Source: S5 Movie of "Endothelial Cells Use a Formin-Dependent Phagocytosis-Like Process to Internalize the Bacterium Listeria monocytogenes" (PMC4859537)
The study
The authors infect cultured primary human umbilical vein endothelial cells (HUVEC) with Listeria and use microscopy, flow cytometry, siRNA and inhibitors to ask how bacteria enter these cells and what happens to the infection afterwards.

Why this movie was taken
It is part of the basic description of infection with the strain used in much of the study, JAT983. This strain carries a point mutation (G486D) in the pore-forming toxin listeriolysin O, previously reported to be less haemolytic. It carries a red fluorescent protein gene under the actA promoter, designed to be expressed once a bacterium is in the host cell cytoplasm. Single panel: HUVEC in grey (apparently phase contrast), with bacterial signal superimposed in green. No siRNA or drug is mentioned. Playback is 1800 times real time; 120 frames; the frame interval and time since infection are not stated. Scale bar 50 µm.

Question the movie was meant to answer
Where is the bacterial signal in relation to the endothelial cells, and how do the bacteria and the cells behave over time?

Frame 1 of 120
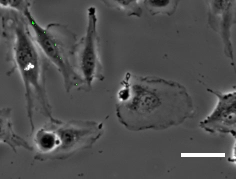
The system is a sparse culture of human endothelial cells carrying a cytosolic pathogen. In other work, Listeria taken into a host cell is first held in a vacuole. Listeriolysin O helps break that membrane, and in the cytosol PrfA-dependent activation raises ActA more than 200-fold (PMC4945081). ActA protein then recruits host Arp2/3 to build actin tails that push bacteria through the cytoplasm and into neighbours. Because the reporter is driven by the actA promoter, it should mark mainly bacteria that have reached the cytosol; a cell without signal could still hold silent, vacuolar bacteria. The movie asks whether bacteria with the weakened toxin multiply, move and spread, and how their hosts fare.

Infection is already established here but confined: one spindle-shaped cell holds nearly all the signal, as a brighter cluster toward one tip and small spots along its body, with another spot near its far end, beside a neighbour. The cluster is probably several bacteria, and the scattered spots suggest separate bacteria dispersed through the cytoplasm, though a still cannot show motility. That host remains spread and attached, as do most neighbours, including a broad cell with a wide, thin lamella. The compact, phase-dark rounded bodies against two cells carry no reporter; a still cannot say whether each is a contracted living cell, a dying one or debris.

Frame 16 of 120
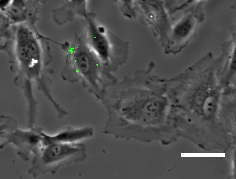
The infection is growing and probably beginning to spread, while its host stays viable. The heavily infected cell shortens its spindle and spreads flatter, and more actA-reporter spots appear around its nucleus, with a larger cluster at the same end. Replication in the cytosol is the likely cause, though late vacuolar escape could add newly lit bacteria. Spots change position between frames as the host reshapes, so actin-based motility is plausible but unproven. Single spots now overlie the adjoining spindle cell (from frame 12), the broad cell whose margin has reached the host (from about frame 14), and the edge of the cell linked to it by a thin process. Contact fits ActA-driven cell-to-cell spread, but separate earlier uptake is possible.

Elsewhere, one of the rounded bodies of frame 1 proves to be a living cell: it flattens by frame 4, then a cell there rounds up by 5, divides in two at 9 and re-spreads, without reporter signal. Its rounded phase lasts about four frames, which suggests that the interval so far spans hours.

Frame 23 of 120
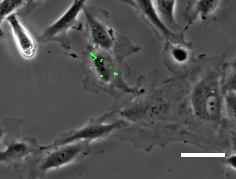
The infection is expanding mainly inside its original host. Reporter-positive bacteria, mostly gathered in one cluster beside the nucleus at frame 16, now form several clumps along and over the nucleus, with others farther out in the cytoplasm. Cytosolic replication plus dispersal probably explains this; actin-based motility could contribute, but no tails are resolved. The host stays flat and attached.

The neighbours lag: the adjoining spindle cell and the broad cell each keep roughly one spot, so any bacteria there have not visibly multiplied. Another spot lies along the thin process joining the host to its other neighbour, a possible route for spread, though its direction is unclear.

That neighbour rapidly withdraws both tails after frame 20, becoming narrow and phase-bright and leaving fine retraction fibres. Its single spot travels with the contracting body, strengthening its assignment to this cell, but is no longer evident at frame 23, when the cell thickens. Migration, mitotic rounding or early death could explain the detachment. An uninfected-looking cell also contracts to a compact dark body, without turning phase-bright, so contraction alone does not indicate infection damage.

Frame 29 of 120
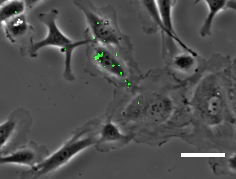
Host-cell movement is now redistributing the infection alongside bacterial growth. The spot on the thin process at frame 23 stays beside the dark remnant left when the neighbour withdrew. A migrating cell then extends a lamella over both, pulls into a three-armed shape and carries them at the base of an arm. This cell may be engulfing a bacterium in abandoned cytoplasm, a route that would not need an actin tail, but the spot could simply be stuck to its surface.

In the original host, bacteria scatter around the nucleus, then regroup at one end while others line up into the tail reaching the broad cell. Motility and cell reshaping could both contribute. The adjoining spindle cell now shows two or three spots, weakly suggesting spread or growth; the broad cell still has one.

The withdrawn neighbour rounds fully by frame 26, pinches into two lobes at 27, and both daughters flatten by 29, so this was mitosis rather than death. A single spot appears over one daughter from frame 28 and none over her granule-bearing sister. If it is the spot last seen at frame 22, the division left one daughter without visible bacteria, though the gap in between and a spot-bearing cell nearby keep that uncertain.

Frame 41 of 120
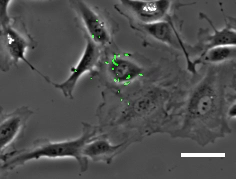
The infection is spreading out within its original host and has probably advanced into the broad neighbour. The host's nearly continuous cluster has broken into short rods and clumps ringing the nucleus, some reaching the thin cytoplasm. A file of bacteria extends toward the adjoining spindle cell by frame 37, then loosens. Replication and ActA-driven motility fit this dispersal, but the host also draws in its tail, and no actin tails are resolved.

As that tail shortens, the bacteria at its tip do not all return with it: about three spots now line the path to the broad cell's nucleus, where there had been one. Transfer is likely, although overlapping lamellae could hide which cell owns them. The spindle cell holds about three spots, with little growth.

The migrating cell stretches, snaps back, rounds and re-spreads, yet its single spot stays paired with the dark remnant and does not multiply. This weakens my engulfment idea and favours attachment to its surface. All these hosts remain attached.

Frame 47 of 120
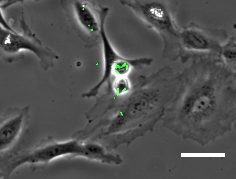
The heavily infected host enters mitosis and appears to divide, distributing its bacteria between two daughters. It was still flat, with a visible nucleus, at frame 42. By 43 it rounds up and its reporter-positive bacteria crowd along one side. It then elongates and pinches into two similar lobes by 47. Such smooth symmetry favours cytokinesis over blebbing death, though re-spreading is still needed to prove viability. Bacteria line the cell edge and poles, leaving the middle mostly clear, probably because the spindle and chromosomes exclude them. The split looks uneven, with more signal in the daughter beside the migrating cell, so division itself multiplies infected cells without ActA-driven spread.

As the host withdraws, signal remains over the broad cell near its nucleus, strengthening the case for transfer.

The migrating cell moves off, leaving a spot and the dark remnant separately on bare substrate. That supports surface attachment over engulfment, although nearby spots make identity uncertain. The spindle cell's few bacteria barely increase.

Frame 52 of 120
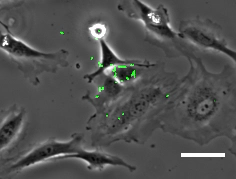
Division of the heavily infected host succeeded, leaving two viable infected daughters. Both flatten and re-spread by frame 49 and stay attached, which supports cytokinesis. In Caco-2 cells Listeria prolongs mitosis through ActA and InlC (PMC7354435); here the host stayed rounded for about four frames, much like the reporter-negative cell that divided at frame 9, so no delay is evident. The inheritance was unequal: reporter-positive bacteria ring the dark body of the daughter beside the three-armed migrating cell, while its sister holds only a few, mostly at one side. As the daughters flatten, their packed bacteria disperse again.

Spread to the migrating cell is unclear. From frame 50, several spots lie along its base and the arm touching the richer daughter, but at least one lies within a few micrometres of where a spot had rested on bare substrate since frame 45, so some may be extracellular. The broad cell goes from one apparent spot to three: one appears where the sister's tip had lain before withdrawing, while the other two were already distinct at frame 42, lay side by side during the host's mitosis, and now separate.

The lightly infected spindle cell rounds abruptly between frames 51 and 52; mitosis or death is possible. Stray spots come and go on bare substrate, so some bacteria are probably extracellular.

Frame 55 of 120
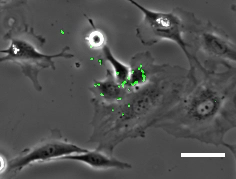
The infection stays concentrated in the daughters of the divided host, and cell movement now tests which neighbours really hold bacteria. The three-armed cell retracts its side arms by frame 54 and draws its body between the two daughters. Two spots that lay along its trailing side are left on bare substrate, which shows that they were extracellular, not transferred. One other spot stays with the moving body and is the better candidate for an internalised bacterium.

The richer daughter narrows with bacteria lining its sides, then by frame 55 pushes out a thin lamella. A clump remains at its junction with the sister and the migrating cell, a plausible transfer site. The sister's spots now surround its nucleus and are slightly more numerous, fitting replication or local exchange. The broad cell's three spots shift together, suggesting they are carried by the cell rather than actively motile.

The lightly infected cell remains round, smooth and tethered, but undivided; prolonged mitosis is possible, death not excluded.

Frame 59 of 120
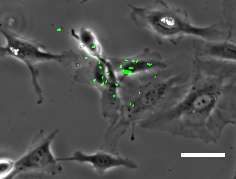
The lightly infected cell that rounded up was in mitosis: it pinches into two lobes by frame 57 and begins to elongate and re-spread by 59, which argues against death. Its spots stay mainly with the lobe nearer the original infection, so the other daughter may have escaped visible infection. With few bacteria, division can dilute an infection by chance as well as multiply infected cells.

The richer daughter of the first host polarises into a spindle while many of its bacteria gather into a dense clump at one end, probably through reshaping plus growth. One spot separates from its far side and stays over the broad cell's lamella, a candidate for ActA-driven spread, although overlap or release is possible.

Its sister extends a lamella to one of the spots left on bare substrate, which then moves with the cell, suggesting capture or surface attachment. The migrating cell slides between the daughters with spots along its length, but their owner is unclear. The broad cell retracts its near margin, leaving fibres, yet keeps its few bacteria.

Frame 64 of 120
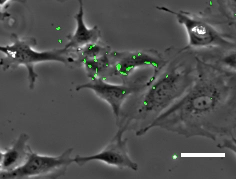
The dividing cell completes cytokinesis, and its few bacteria go to only one daughter. By frame 64 the far daughter has flattened and pulled out a long process with no visible reporter, while the other re-spreads against the original host's poorer daughter, carrying a small group of bacteria. Division here seems to have produced an apparently uninfected cell, though silent vacuolar bacteria cannot be excluded.

The migrating cell slips out from between its infected neighbours with a single spot, so most spots earlier aligned with it belonged to them. Prolonged contact evidently brought little transfer. A spot at the poorer daughter's margin disappears after frame 59 while another settles on bare substrate about 30 µm away and then stays put. It could be the same particle released and resettled, or a different one, so capture by the daughter is neither shown nor excluded.

In the richer daughter, the dense clump loosens into rods along the concave edge as the cell arches, and an arm to the broad cell holds a bacterium, a possible transfer route. The spot on the broad cell's lamella now moves with that cell, strengthening the case for spread.

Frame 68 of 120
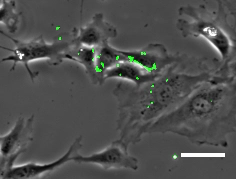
The infected cells crowd together, bringing their bacteria up against shared borders, and the case for spread strengthens. The migrating cell draws in its trailing arms and wedges itself against the richer daughter, whose bacteria line up along the facing edge as a nearly continuous dense file. Phase-bright edges there and between the poorer daughter and the re-spread mitotic cell suggest taller, contracted cell sides. Crowding probably helps gather the bacteria, with motility and growth possible contributors.

The migrating cell carried one spot, but a second, well separated one appears at frame 66 and both then travel with it. Transfer from an adjoining daughter is plausible, as is division followed by rapid motility.

As the richer daughter's arm withdraws, its bacterium remains over the broad cell. That makes about five there, up from three at frame 55. The two additions, on the lamella and under the arm, both came from the richer daughter's side, while the close pair near the nucleus is the same pair that has repeatedly merged and separated. Likely arrivals, rather than replication, therefore account for the rise. The broad cell spreads into the vacated space, showing that its bacteria have not impaired attachment or protrusion.

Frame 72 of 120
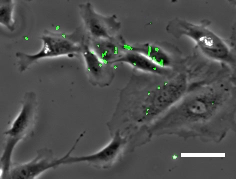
The richer daughter is being stretched, and its bacteria split into two groups. The continuous file of frame 68 breaks by 69-70. Some bacteria stay around the nucleus, with one row now crossing the cell beside it, while a compact group lines up inside the narrowing process toward its sister by 71. Confinement by the thinning cytoplasm probably imposes this alignment, though active motility could contribute. The process offers a possible route for transfer, but no bacterium is seen crossing.

The poorer daughter's border clump loosens into short files beside its nucleus, and one spot now lies over the edge of the re-spread mitotic cell as that cell pushes out a lamella. Transfer is possible, but their edges overlap.

The migrating cell keeps two spots, supporting their internalisation; a third, at its tail from frame 69, is left on bare substrate. The broad cell still has about five that move with it, so multiplication there is slow. All the hosts remain attached and protrusive.

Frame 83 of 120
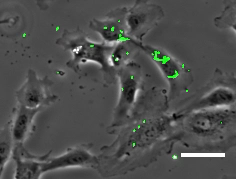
Bacterial growth remains centred on the divided host's two daughters as the cell group pulls apart. The richer daughter draws its bacteria-packed process back by frame 76 and separates from the migrating cell. Its bacteria then form bars and clumps around the nucleus, and by frame 83 a few isolated spots lie in or over its outer lamella. ActA-driven dispersal is plausible, but no tails are resolved.

Meanwhile the poorer daughter gathers bacteria at the end facing its sister. Spots lie along the thin process linking them around frame 79, a possible exchange route, though neither direction nor crossing is clear.

Sparse infections stall: the migrating cell keeps two spots, the mitotic daughter about three and the broad cell four or five, through substantial movement. The flat cell beyond the broad one has carried a single faint spot near its nucleus since about frame 44, still unmultiplied. Retention supports internalisation, and local bacterial numbers or vacuolar trapping may limit growth. A single spot now follows the granular cell while its former neighbour stays on bare substrate, so uptake of a settled bacterium, transfer or surface attachment is possible. All these hosts remain attached.

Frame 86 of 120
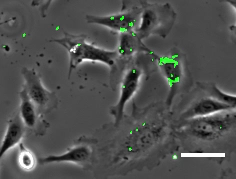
Bacteria now appear to be moving along the process that links the two infected daughters, and for the first time a direction can be suggested. At frame 83 the poorer daughter's clump tapers into its base; by 84 a short rod lies farther along, and through 86 a spot advances toward the richer daughter while another sits near the sister. ActA-driven motility channelled by the narrow cytoplasm fits, but if the process is the richer daughter's tail, its shortening could carry bacteria inward. Entry into her body is not seen.

The richer daughter becomes compact, and her bacteria condense into masses at both ends of the nucleus. The isolated lamellar spots are gone by 86, so any dispersal there was transient.

The migrating cell keeps its two spots and the broad cell its four, still without clear growth. A reporter-negative cell rounds up by 84 and stays tethered and undivided; mitosis is likely, death not excluded.

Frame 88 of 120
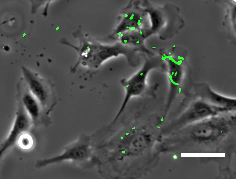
The richest infected daughter now gives the clearest sign yet of active bacterial movement. Her tail toward the broad cell held no reporter at frame 86, but two bacteria lie far down it by 87, and both reach its tip over the broad cell's margin by 88. They move away from the nucleus while the tail stays extended, so retraction cannot have carried them. ActA-driven motility channelled by the narrow tail is the likely explanation, although no actin tails are resolved and entry into the broad cell is unproven. Her dense masses also open into arcs and short rods, with a few spots farther out.

The spot on the process linking the daughters stays short of her body and ends beside that process, so my suggested direction no longer holds.

The poorer daughter retracts her long tail and compacts against the mitotic daughter, where overlap makes ownership of border bacteria uncertain. The migrating cell keeps two spots. The rounded, reporter-negative cell loses its visible tether and shifts toward a neighbour, still undivided; its fate remains open.

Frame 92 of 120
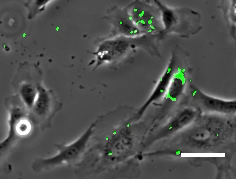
The richer daughter is probably seeding more neighbours, but not the one I proposed. Up to three bacteria lie in her tail by frames 89–90, yet none joins the broad cell, which keeps its four or five. By frame 91 one seems to return up the tail, while another lies over the previously dark spindle cell beside it and is nearer its nucleus by 92. A rod that left her body at frames 87–88 also reaches the tip of another neighbour. ActA-driven transfer fits, though overlap and lost identities prevent certainty.

The migrating cell swings alongside her as specks appear at their junction at frame 89, and holds three spots by 92 instead of two. Transfer or bacterial division could explain this. Most bacteria in the richer daughter pack into a cap and an arc at opposite nuclear poles, probably squeezed there as she compacts.

The bacterium from the linking process rejoins the poorer daughter's group. The rounded, reporter-negative cell has stayed undivided longer than the earlier mitoses; it remains smooth and unblebbed, so slow mitosis, arrest and death are all still open.

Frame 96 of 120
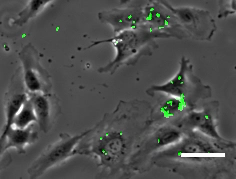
The richer daughter has probably seeded the neighbour whose tip a bacterium had reached at frame 92. That rod moves in along the cell's edge, passes the nucleus by frame 94 and sits behind it at 96, staying with the cell as it rounds its tip into a lamella. It shifts relative to the nucleus, so simple carriage does not explain it. ActA-driven motility fits, though rearward flow of a surface-bound bacterium could look similar. The spindle cell likewise keeps its single rod, which strengthens transfer.

The migrating cell pivots and fans out a lamella with three bacteria aboard, supporting internalisation of the third. Meanwhile the richer daughter's packed cap loosens, and rods spread over the nucleus; replication probably adds to them. She remains attached but compact. The broad cell still has only about five.

The rounded, reporter-negative cell was in a slow mitosis: it splits by frames 93–94, and both daughters re-spread by 96. It stayed rounded longer than either infected cell that divided, so slow division here is not a mark of visible infection.

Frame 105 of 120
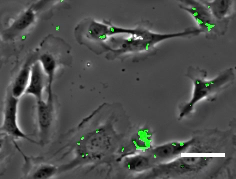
The richer daughter has probably seeded one neighbour a second time. By frame 101 a new rod lies at the end of that cell facing her; over the next frames it passes the nucleus, ending by 105 near the bacterium that arrived earlier. As both travel relative to the nucleus, ActA-driven transfer and motility look likelier, though no tails are resolved and a surface-bound bacterium carried by membrane flow remains possible.

The granular cell gains a similar candidate. As the poorer daughter pulls away, a rod appears beside its process at 101, then moves roughly 20 µm inward to the body by 105, independently of the bright granules.

In the richer daughter, bacteria loosen, encircle the nucleus, then pack into a mass as she compacts; replication probably contributes. She remains attached, but her health is uncertain. The migrating cell breaks away with its three bacteria and perhaps a faint fourth in its tail, while the broad cell still holds about five, so growth remains very uneven between hosts.

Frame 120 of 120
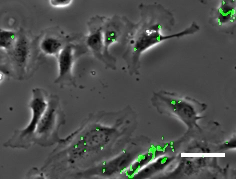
The most heavily infected cell is still alive and re-spreading, so her compact phase was reversible and I set aside my doubt about her health. Her packed bacteria open into arcs by frame 110, ring the nucleus by 115–117, then stretch into files as she elongates beside the seeded neighbour, some reaching her thin edge. Release from confinement explains much of this; replication and ActA-driven motility probably add to it, though no tails are ever resolved. The neighbour's two bacteria become a tight clump, perhaps through division.

The granular cell and the mitotic daughter stretch a thin bridge and separate by about 115–116, each keeping about three bacteria. The migrating cell keeps three beside its nucleus; the broad cell has about six. The poorer daughter compacts at the field's edge, her bacteria around her nucleus.

Passing cells also collect settled bacteria. One spot that had lain still on the substrate since about frame 69 is overrun by a reporter-negative cell from 105 and then travels with it to 120; another is displaced by an advancing lamella at 108–109 and lost. Uptake or surface attachment could explain this.

Overall, infection persists as a dense focus, a second rich daughter and sparse, slowly growing satellites, distributed by host division and probably cell-to-cell spread, without visible killing of the tracked hosts.

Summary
Listeria that escape the vacuole switch on actA (PMC4945081), so reporter signal should mark mainly cytosolic bacteria; in other work, ActA builds actin tails that drive motility and cell-to-cell spread. Times are frame numbers because the interval is not stated; repeated divisions suggest many hours. At frame 1, one spindle-shaped endothelial cell holds nearly all the signal. Its bacteria become more numerous and surround the nucleus by frame 41, probably through replication. The host rounds at frame 43, divides by 47 and re-spreads by 49, giving two unequally infected daughters. The broad neighbour gains about five bacteria between frames 14 and 68, mostly by probable arrival. A lightly infected cell divides at frames 52–64, leaving one daughter without visible signal. From frame 87, bacteria run down the richer daughter's tail, and single rods later travel along neighbouring cells (frames 92–105). By frame 120, dense infections remain in both daughters, several neighbours hold a few bacteria each, and many cells show none. No tracked infected host visibly dies.

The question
The movie answers partly. Location is fairly clear: most signal lies within endothelial outlines, around nuclei and in processes, and moves with its hosts (frames 1, 47, 64, 120). Spots on bare substrate are exceptions. Host behaviour is clear: infected cells stay attached, migrate and divide (43–52, 57–64). Bacterial increase is evident: reporter area in the field rises about 20-fold between frames 3 and 120, although crowded bacteria merge and delayed reporter activation could contribute. The rise slows, doubling in about 16 frames up to frame 41 and about 54 after frame 75, partly through that merging. Motility is best supported at frames 86–88 and 92–105, where bacteria move relative to nuclei. Spread is likely but unproven here, because cells overlap and no actin tails are resolved; finer-scale companion movies of this strain do show tails, protrusions and a transfer into a neighbour. Initial entry is not shown, and this movie has no wild-type comparison, so nothing can be attributed to the G486D mutation.

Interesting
Host division partitions infection unequally. Daughters inherited different loads at frames 47–52, and one daughter at frame 64 showed no bacteria; an earlier division at frame 27 may have done the same. Division could therefore both multiply and clear infected cells. I am confident of the unequal signal, less so of clearance. Listeria prolongs mitosis in Caco-2 cells (PMC7354435), but here the slowest division (rounding from frames 84–87, splitting at 93) was in a reporter-negative cell. Tracking many divisions with a constitutive bacterial marker would test both points.

Sparse infections grow slowly: the broad cell rises only from about one bacterium to six, largely by arrivals, and a flat cell beyond it carries one faint spot from about frame 44 to at least 106 without multiplication. Host restriction, vacuolar trapping or losses could explain this. Confidence is moderate, as counts are small. Single-bacterium lineages with vacuole and autophagy markers, in wild-type and G486D strains, would separate these.

Reporter-positive spots persist on bare substrate (frames 47, 64, 88), and passing cells can collect them: one begins to travel with the granular cell around frame 72, and another with a previously dark cell from frame 105. This may be a contact-independent route between cells, or only surface attachment. The spots could be bacteria shed from hosts that retain stable fluorescent protein, leaky expression, or fluorescent debris. Confidence in their origin is low. Antibody staining before permeabilisation, gentamicin treatment and an ActA-deficient strain could distinguish extracellular bacteria, debris and ActA-dependent release.

